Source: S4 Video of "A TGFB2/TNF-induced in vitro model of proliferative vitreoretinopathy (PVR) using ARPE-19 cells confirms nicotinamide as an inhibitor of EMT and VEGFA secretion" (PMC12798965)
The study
The authors treat confluent ARPE-19 cells, a human retinal pigment epithelial line, with the cytokines TGFB2 and TNF together ("TNT"; usually 10 and 5 ng/mL), film them live, and test what nicotinamide (NAM, a form of vitamin B3) does in this setting.

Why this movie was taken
It compares TNT without NAM (left, "TNT wo NAM") and TNT with NAM (right; labelled 16 mM, although the methods give 20 mM). Upper row: nuclei stained with Hoechst (blue), 4x objective. Lower row: trajectories of the same nuclei, detected with StarDist and linked with TrackMate; the methods describe tracks showing the preceding 10 h. Track colour gives instantaneous speed, 0 to 1.0 µm/min. Images were acquired every 20 min; the printed clock (apparently h:min) runs from 00:20 to 119:40. Scale bar 1000 µm.

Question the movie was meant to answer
How do nuclei move and how are they distributed over time under TNT, and does adding NAM make any difference?

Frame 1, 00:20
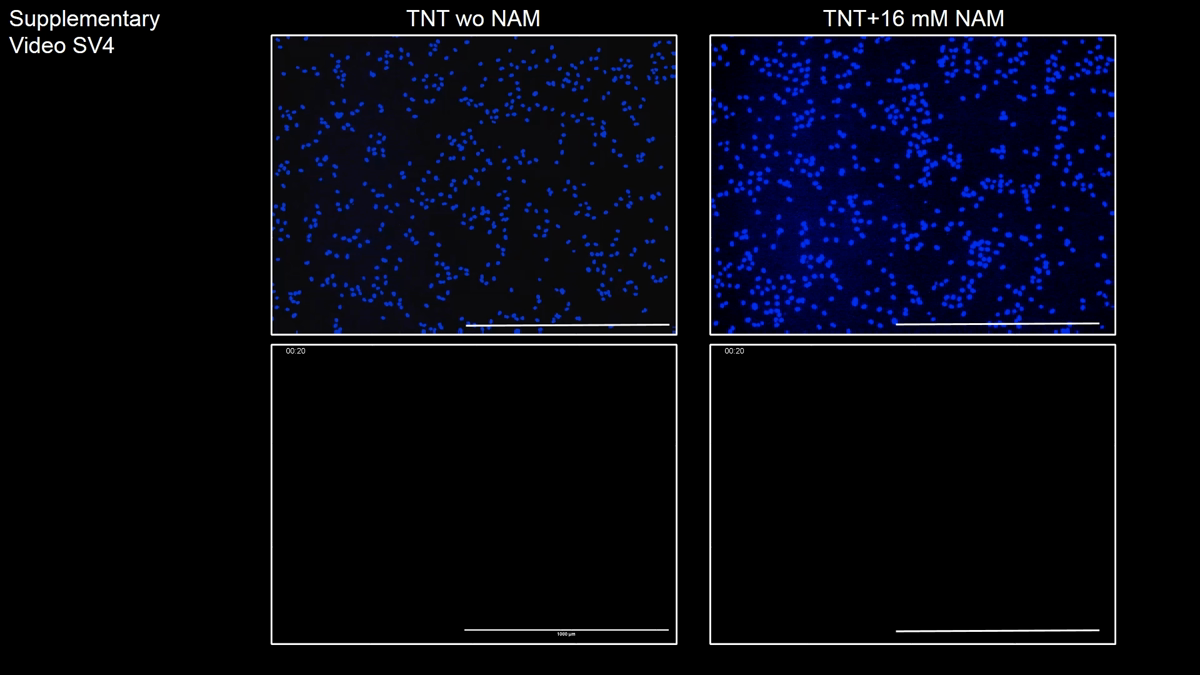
The cells here are ARPE-19, a line derived from the retinal pigment epithelium. In the eye this layer is a quiescent sheet, held by cell-cell junctions and attachment to Bruch's membrane, that supports the photoreceptors. In proliferative vitreoretinopathy, displaced RPE cells lose epithelial character, migrate and form contractile scar membranes. In other work, TGFB2 drives this epithelial-mesenchymal transition largely through SMAD signalling, while TNF adds NF-κB-driven inflammatory signalling; in adult human RPE, TGFB1 and TNF together provoke contraction synergistically (PMC6499805). Nicotinamide feeds NAD+ synthesis and can inhibit PARPs and sirtuins; at 10 mM in stem cells it also acted by inhibiting the kinases CK1 and ROCK (PMC8235863), so any effect here could have several routes.

At 20 minutes, neither population shows large-scale organisation. Hoechst-stained nuclei lie mostly singly or in small loose groups with gaps between them, as expected if the cytokines were added shortly before filming, which the movie itself does not state. The gaps need not be bare, because flat cytoplasm is invisible in this stain. Starting numbers are close, roughly 510 nuclei without NAM and 550 with it, although the NAM nuclei are more grouped and display larger and brighter, probably through seeding, staining or display rather than so early a drug response. The tracks are empty because no movement history exists yet. The test is whether TNT mobilises and regroups these cells, and whether NAM alters that.

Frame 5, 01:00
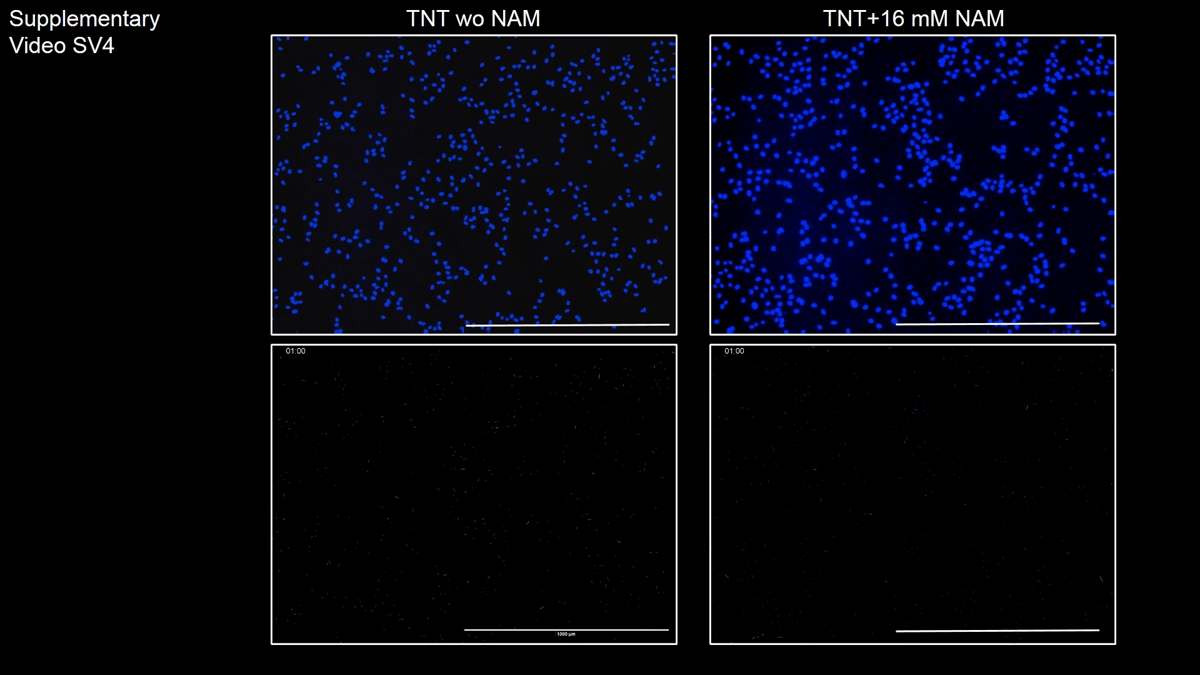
Both populations stay essentially in place over these 40 minutes: the same loose groups of nuclei and the gaps between them can be recognised throughout, with no sign of collective flow or regrouping. The first trajectories are only specks, mostly shorter than a nucleus is wide, so the cells are making small local shifts. Such shifts probably reflect ordinary cytoskeletal jostling, plus some error in locating each nucleus. SMAD and NF-κB signalling can begin within an hour of cytokine exposure, but in other work the remodelling of junctions, adhesions and actomyosin that follows takes many hours, so a quiet start is expected if exposure has only just begun.

The two cultures begin equally quiet: the median nucleus shifts about 6.5 µm in each, so NAM has made no detectable difference to movement yet. A later divergence would therefore have to develop during filming rather than be carried in from the start.

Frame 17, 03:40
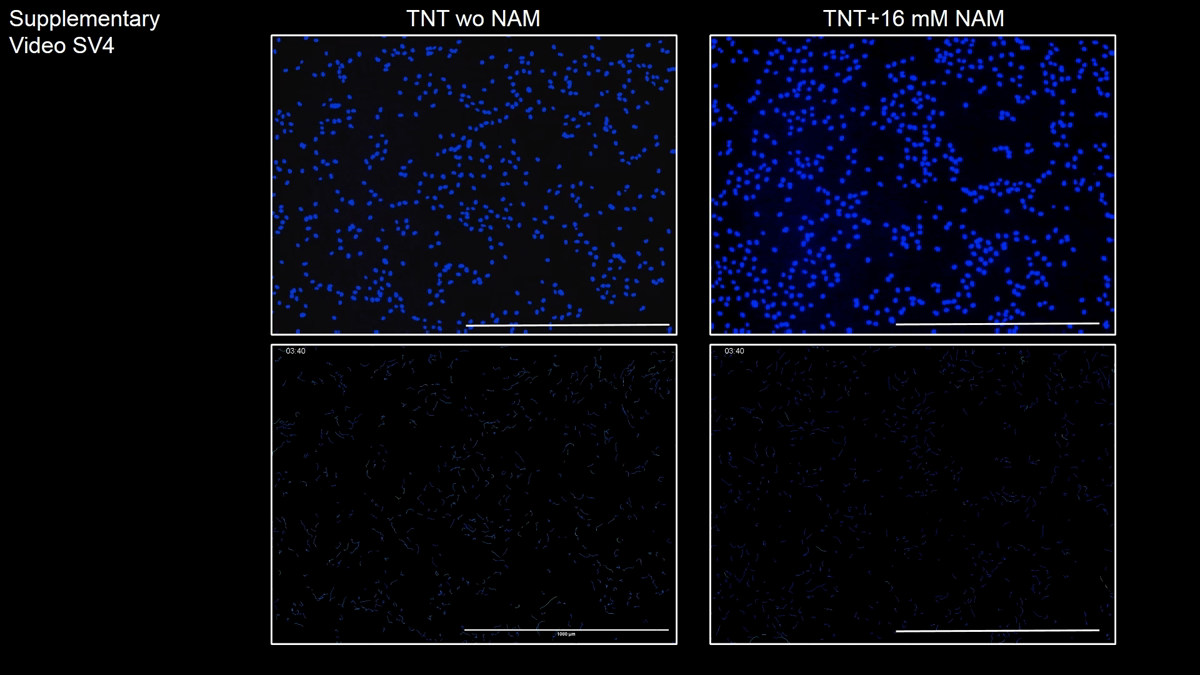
Cells in both cultures are now crawling individually, but neither population is reorganising. Most tracks have grown from specks into short strokes, commonly one to a few nuclear diameters long. Neighbouring strokes point in different directions, so the cells are neither streaming together nor converging on a centre. The longer tracks mainly reflect more accumulated time rather than acceleration, and speeds remain in the low part of the scale. Such movement probably comes from ordinary lamellipodial protrusion and adhesion turnover, and without an untreated culture it cannot be credited to TNT.

Without NAM, the tracks are easier to see, but the cells have so far gone only slightly farther, about 19 µm against 17 µm since 01:00. A difference may just be starting; NAM could be damping motility through kinase inhibition or altered NAD+ metabolism, but the effect is still too small to separate from unequal grouping of the cells. With NAM, the main nuclear groups and the large gaps between them persist, though crowded nuclei become slightly more evenly spaced, perhaps as cells spread and adjust to their neighbours.

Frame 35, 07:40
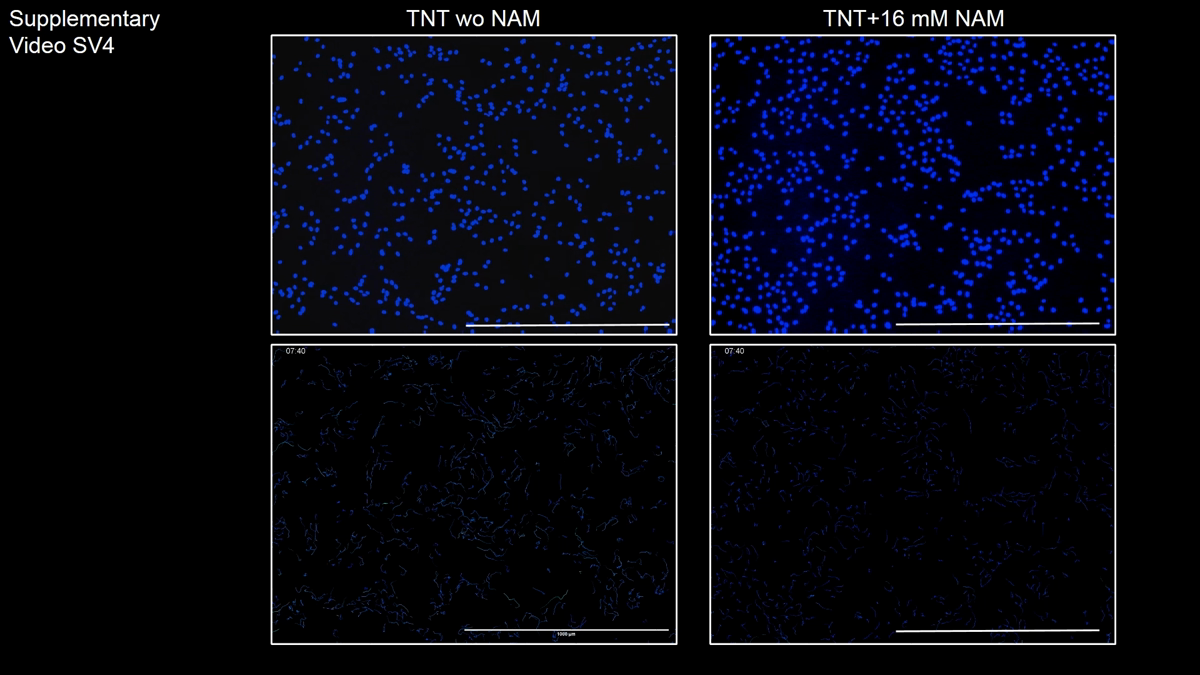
The cells without NAM keep migrating and are now changing neighbours, while the cells with NAM hold their places. Without NAM, many tracks have become long and curved, some about 100 µm or more, and local nuclear groupings have loosened and re-formed as uneven clusters and short files. Some adjacent tracks run roughly parallel, suggesting local coordination through contacts or shared matrix, but there is no field-wide stream or common centre.

With NAM, most tracks remain short although the recorded history has doubled, so these cells are gaining little net distance. Nuclei shift locally, but the same groups and gaps persist. Even cells bordering the wide nucleus-poor gaps barely enter them, which weakens crowding as the whole explanation, though unseen spread cytoplasm could still fill those spaces.

NAM is probably limiting protrusion, adhesion turnover or directional persistence, perhaps through kinase inhibition or altered NAD+-dependent signalling; nuclear tracks cannot distinguish these. Without an untreated control, the movement without NAM still cannot be assigned to TNT.

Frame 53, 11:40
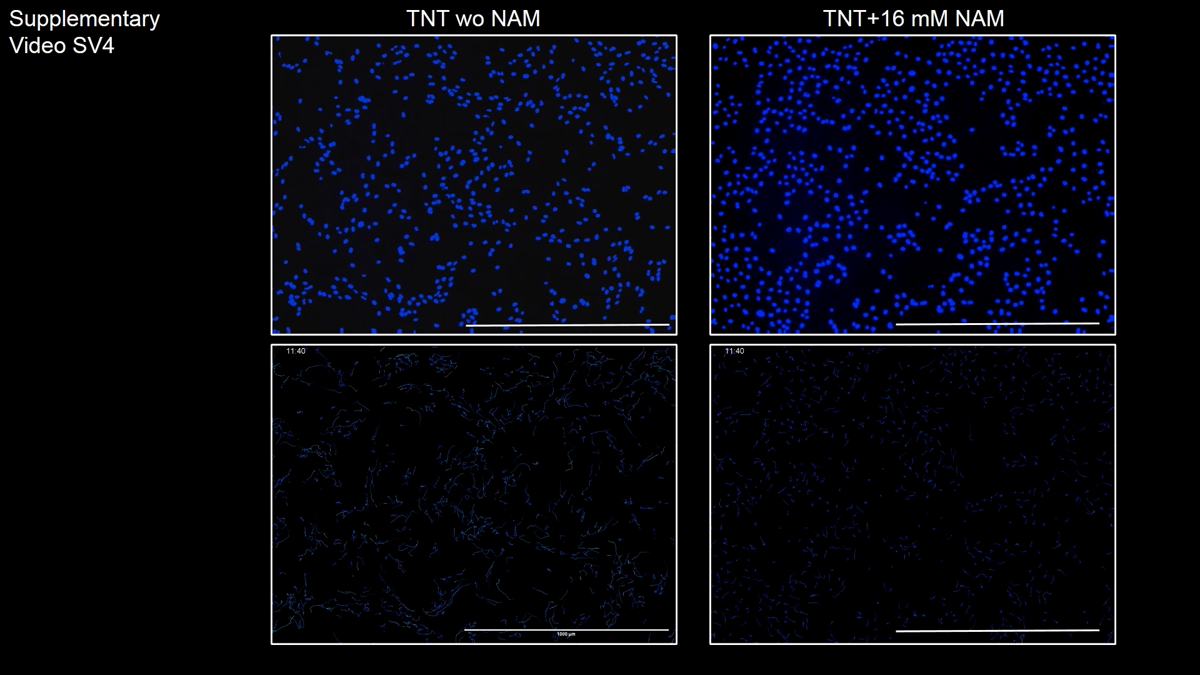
Without NAM, the cells keep migrating and exchanging neighbours, and their nuclei are now more unevenly distributed. Some have gathered into loose, branching bands and short files around broader nucleus-poor spaces. Neighbouring tracks sometimes run parallel, but directions still vary across the field, so this is local regrouping rather than convergence on one centre. Cells probably follow one another through contacts or deposited matrix; contraction could also pull neighbours together, but nuclei alone cannot separate these.

With NAM, the cells remain nearly stationary: the same groups and gaps persist, and most tracks are shorter than at 07:40. If the displayed history is 10 h, the earliest movement has begun dropping out, so shorter tracks suggest that cells have slowed since the first hours. This fits a restraint that builds with exposure to NAM, or cells settling into stable adhesions and contacts. Without NAM, tracks have changed little in overall length, consistent with sustained rather than accelerating migration.

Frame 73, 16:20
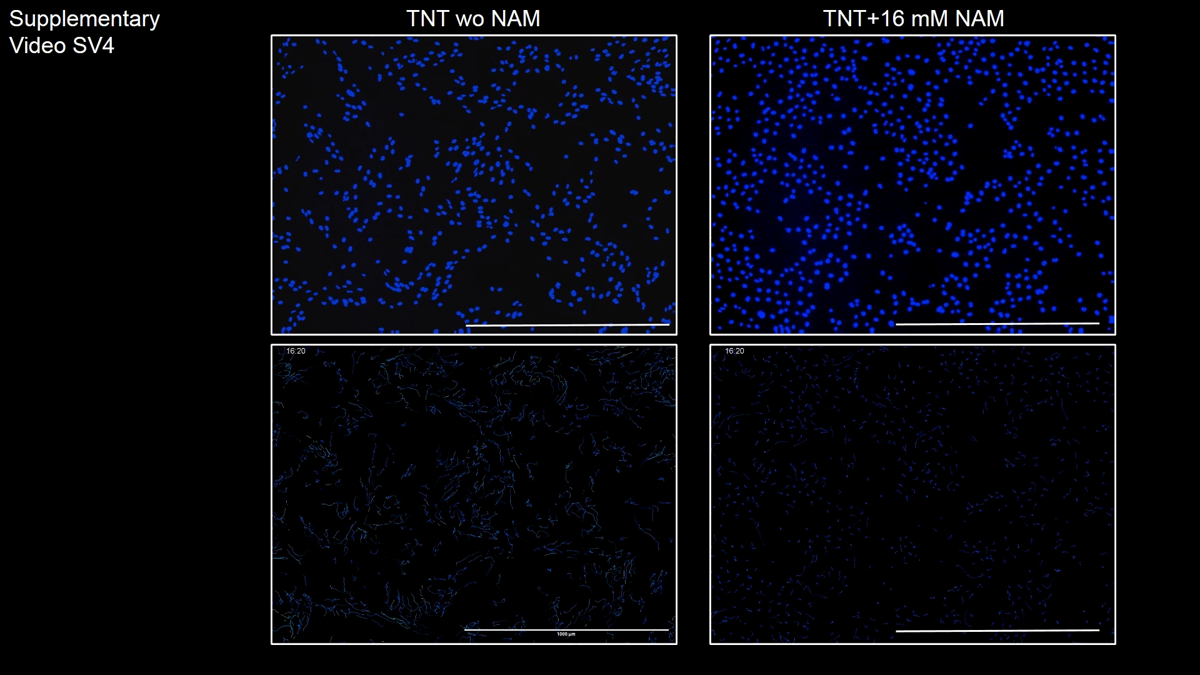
Without NAM, the cells are beginning to coordinate their migration locally. Neighbouring tracks now run side by side in small bundles, and one group in the upper part of the field has traced a curved, swirl-like path, while directions still differ between regions. Nuclei keep gathering into bands around broader, clearer nucleus-poor spaces. The cells are also gaining a little speed: the median distance gained in 10 h has risen from about 52 µm at 11:40 to 58 µm. This timing would suit cytokine-induced changes in adhesion and actomyosin, with cells probably aligning through contacts, shared matrix or mutual pulling, but an untreated culture is still needed to credit TNT.

With NAM, the cells hold their positions, with net gains of only about 23 µm in 10 h, and show neither the local streaming nor the regrouping seen without NAM. They are not inert, however. Single nuclei visibly split in two, and the count has grown by roughly a quarter since the start, partly because touching nuclei have moved apart. The cells therefore divide and space themselves out while migration is restrained, so NAM is not simply halting cell activity.

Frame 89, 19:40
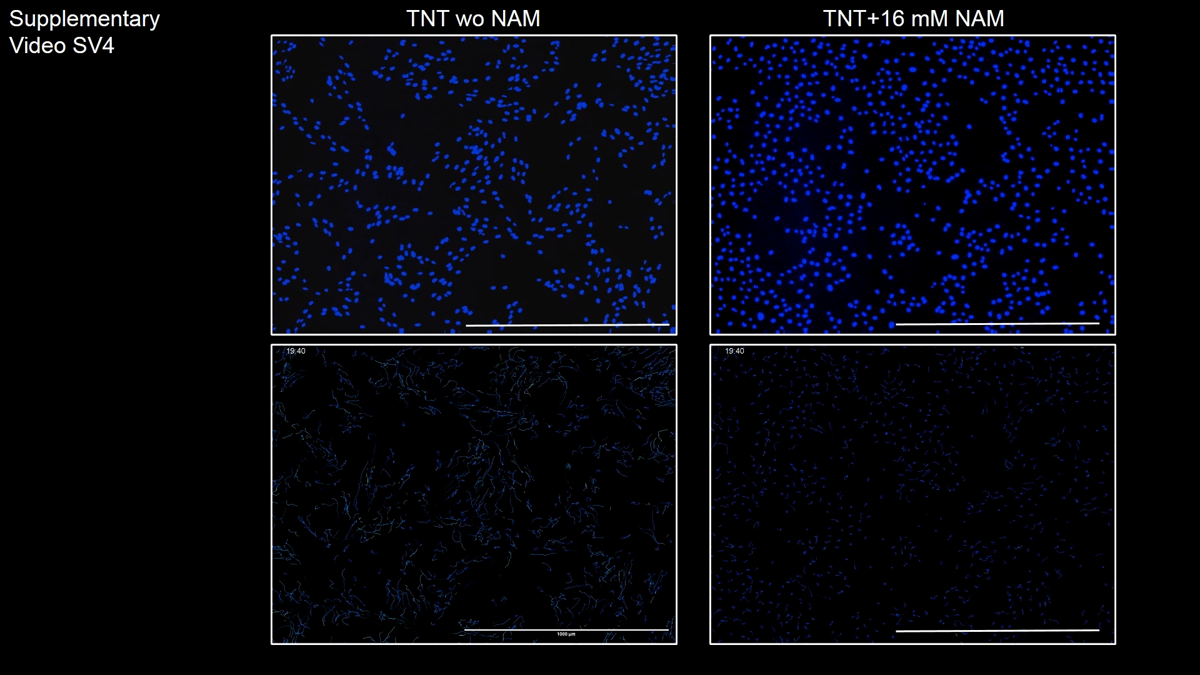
Without NAM, the cells keep migrating and regrouping, but the groups they form are still temporary. The long file of nuclei near the lower edge has broken up, while cells nearby have gathered into a more compact cluster. Other nuclei have drawn into short rows and clumps, leaving clearer nucleus-poor spaces between them. Long, roughly parallel tracks now run through the central band, whereas the curved, swirl-like path is less distinct, so local streams form and fade rather than feeding one fixed centre. Cells probably align through contacts, shared matrix or mutual traction, with adhesions turning over fast enough to let them change partners. The acceleration seen at 16:20 continues: the median 10 h gain has risen from about 58 to 66 µm.

With NAM, the same groups and gaps persist and tracks remain short. These cells make small local adjustments without exchanging neighbours on a large scale. Their nuclei have risen to about 740 from 550 at the start, although some of that gain is touching nuclei coming apart, so cell loss cannot explain the low motility. Where local crowding matches between the cultures, the cells with NAM still move at about a third of the speed, so density does not explain it either.

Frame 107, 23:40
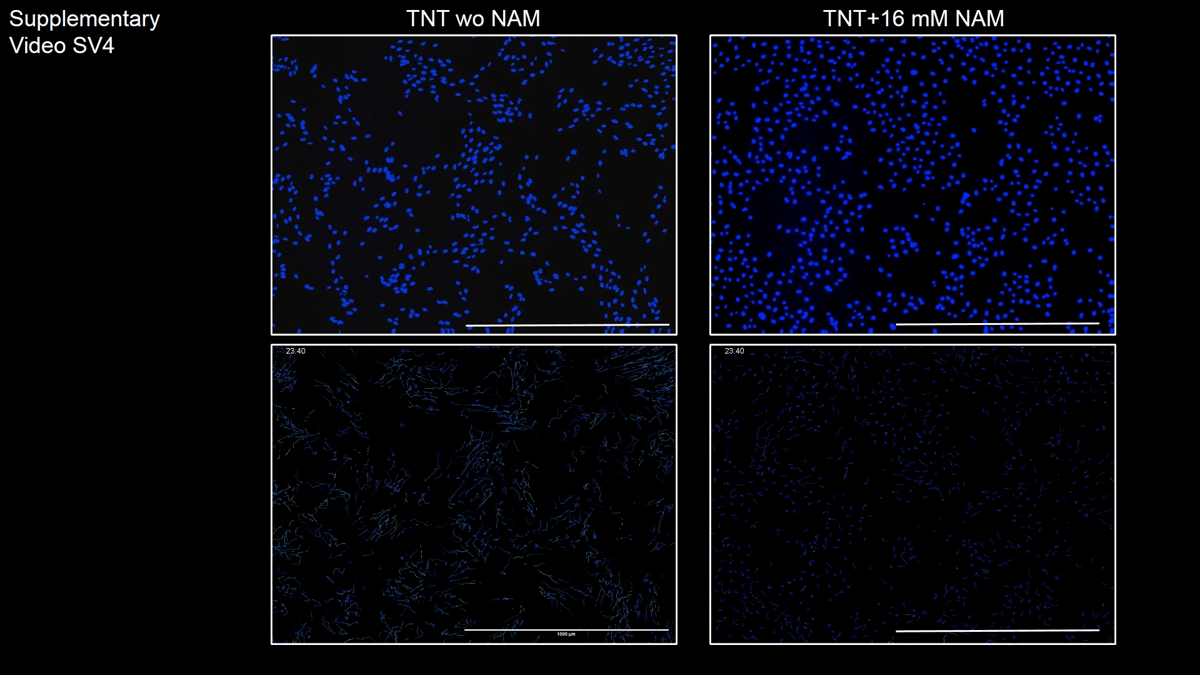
Without NAM, local coordination is strengthening: the cells now travel in clearer parallel groups and gather into tighter clusters. Tracks run side by side in the upper corner, through the central band and along a diagonal path near the lower edge, but these streams have different orientations and share no single centre. Over the four hours, nuclei in the upper middle progressively draw into a compact clump, while others line up in a chain below and beside the central band. As they leave, the nucleus-poor spaces widen, so much of this patterning comes from redistribution of existing cells. Cell-cell adhesion, guidance along matrix and actomyosin traction are probable contributors; Hoechst shows none of them directly.

With NAM, most cells still keep their places and the main gaps persist. Tracks in the upper part of the crowded region are slightly longer than elsewhere, about 26 against 20 µm in 10 h, so a little local movement remains. Their similar orientation is not evidence of streaming, because the whole field shifted together by about 9 µm around 19 to 20 h and left no shared direction once that is discounted.

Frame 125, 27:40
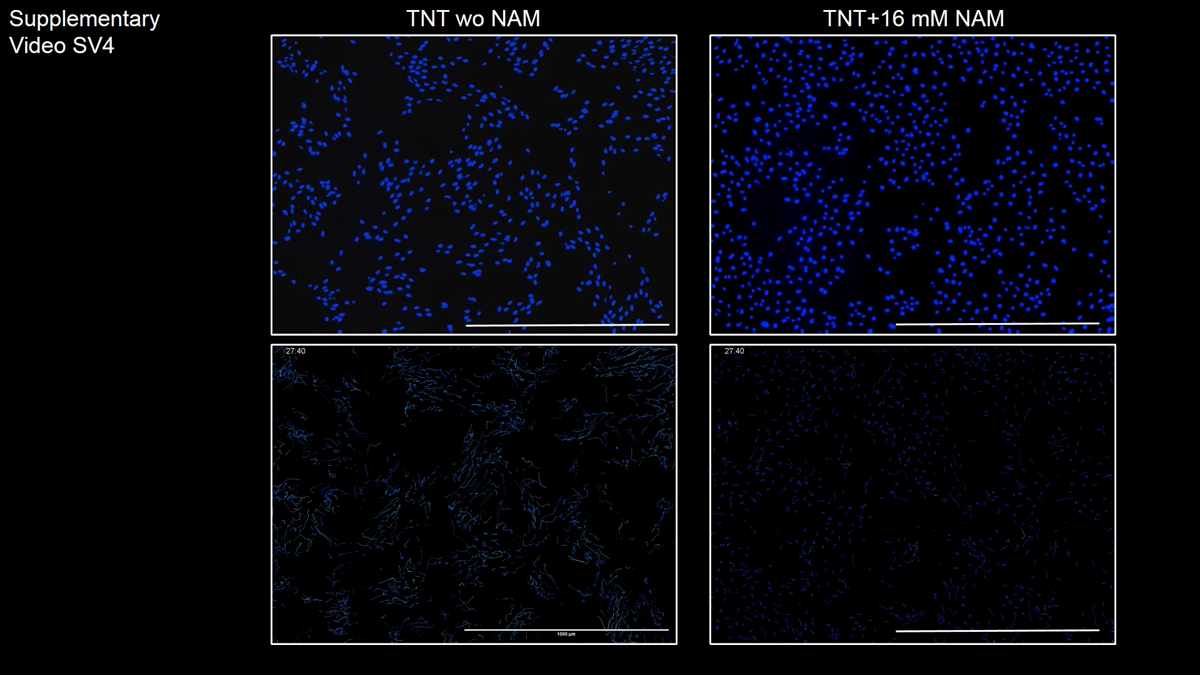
Without NAM, the cells keep streaming locally, and although no single cluster holds, the population as a whole is becoming patchier. The compact clump in the upper middle loosens into an open band, and the dense knot near the lower edge also spreads out. Meanwhile, nuclei gather into a clearer group on the left side and a broad, irregular band across mid-height, leaving a wider nucleus-poor area at lower left. Cells are therefore still exchanging partners, so adhesions probably form and release faster than traction can consolidate any one aggregate. Parallel tracks persist through the centre and upper corner, and the cells are still gaining speed: the median 10 h gain is now about 75 µm, against 68 µm at 23:40. The large upper gap remains. That gap could reflect cells following occupied paths or cohering with neighbours.

With NAM, the cells retain their groups and gaps, and the slightly longer tracks seen in the upper crowded region at 23:40 are less distinct. Their number has stopped rising and their net movement is unchanged, so these cells have settled into a restrained, widely spread arrangement.

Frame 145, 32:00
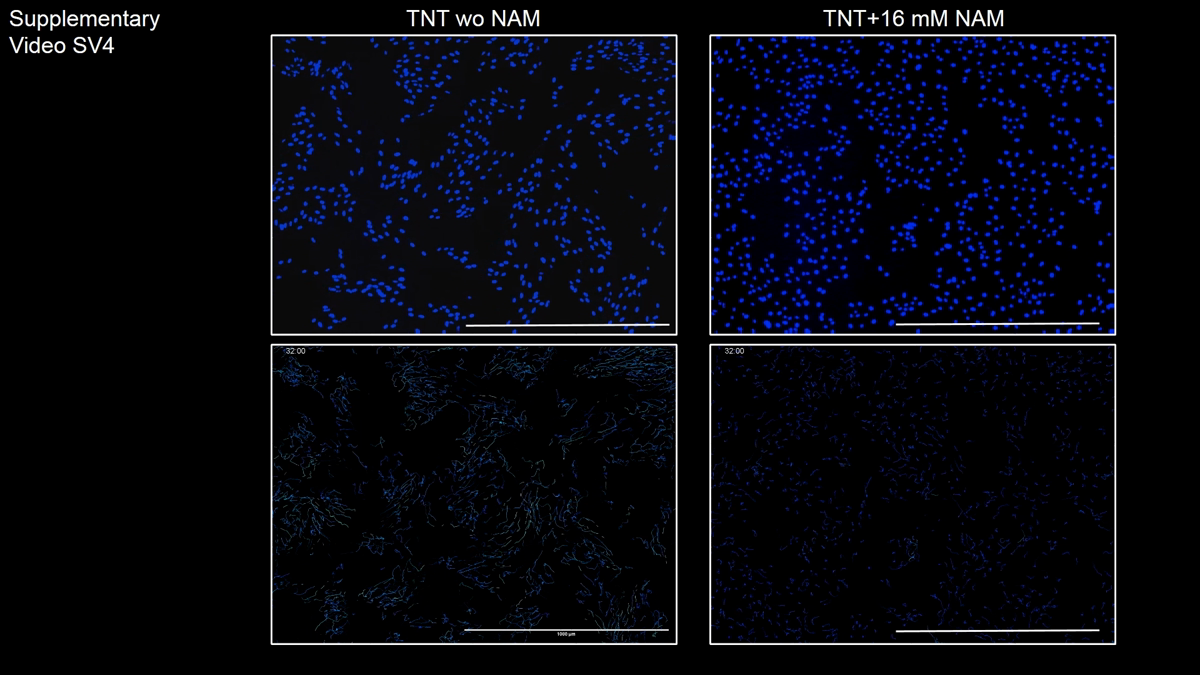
Without NAM, the cells keep exchanging partners, and the broad mid-height band of 27:40 is breaking into separate groups. Part of it condenses into a compact knot left of centre. Near the lower edge, cells that were in looser clumps draw together into a dense, elongated row. Nuclei in the upper middle also regroup into a clump, clearing the space between them and the central cells, so clusters can re-form in a region after loosening. Long, curved tracks sweep through the centre-right while straighter parallel bundles occupy the upper corner and left side, so coordination remains regional. Cell-cell adhesion and actomyosin traction probably gather the groups while continued crawling remodels them; nuclei cannot show whether the cells are pulling or simply following one another.

With NAM, the main groups and gaps persist and tracks stay short. One small group beside the central gap becomes tighter, so these cells can still draw together locally without wider rearrangement.

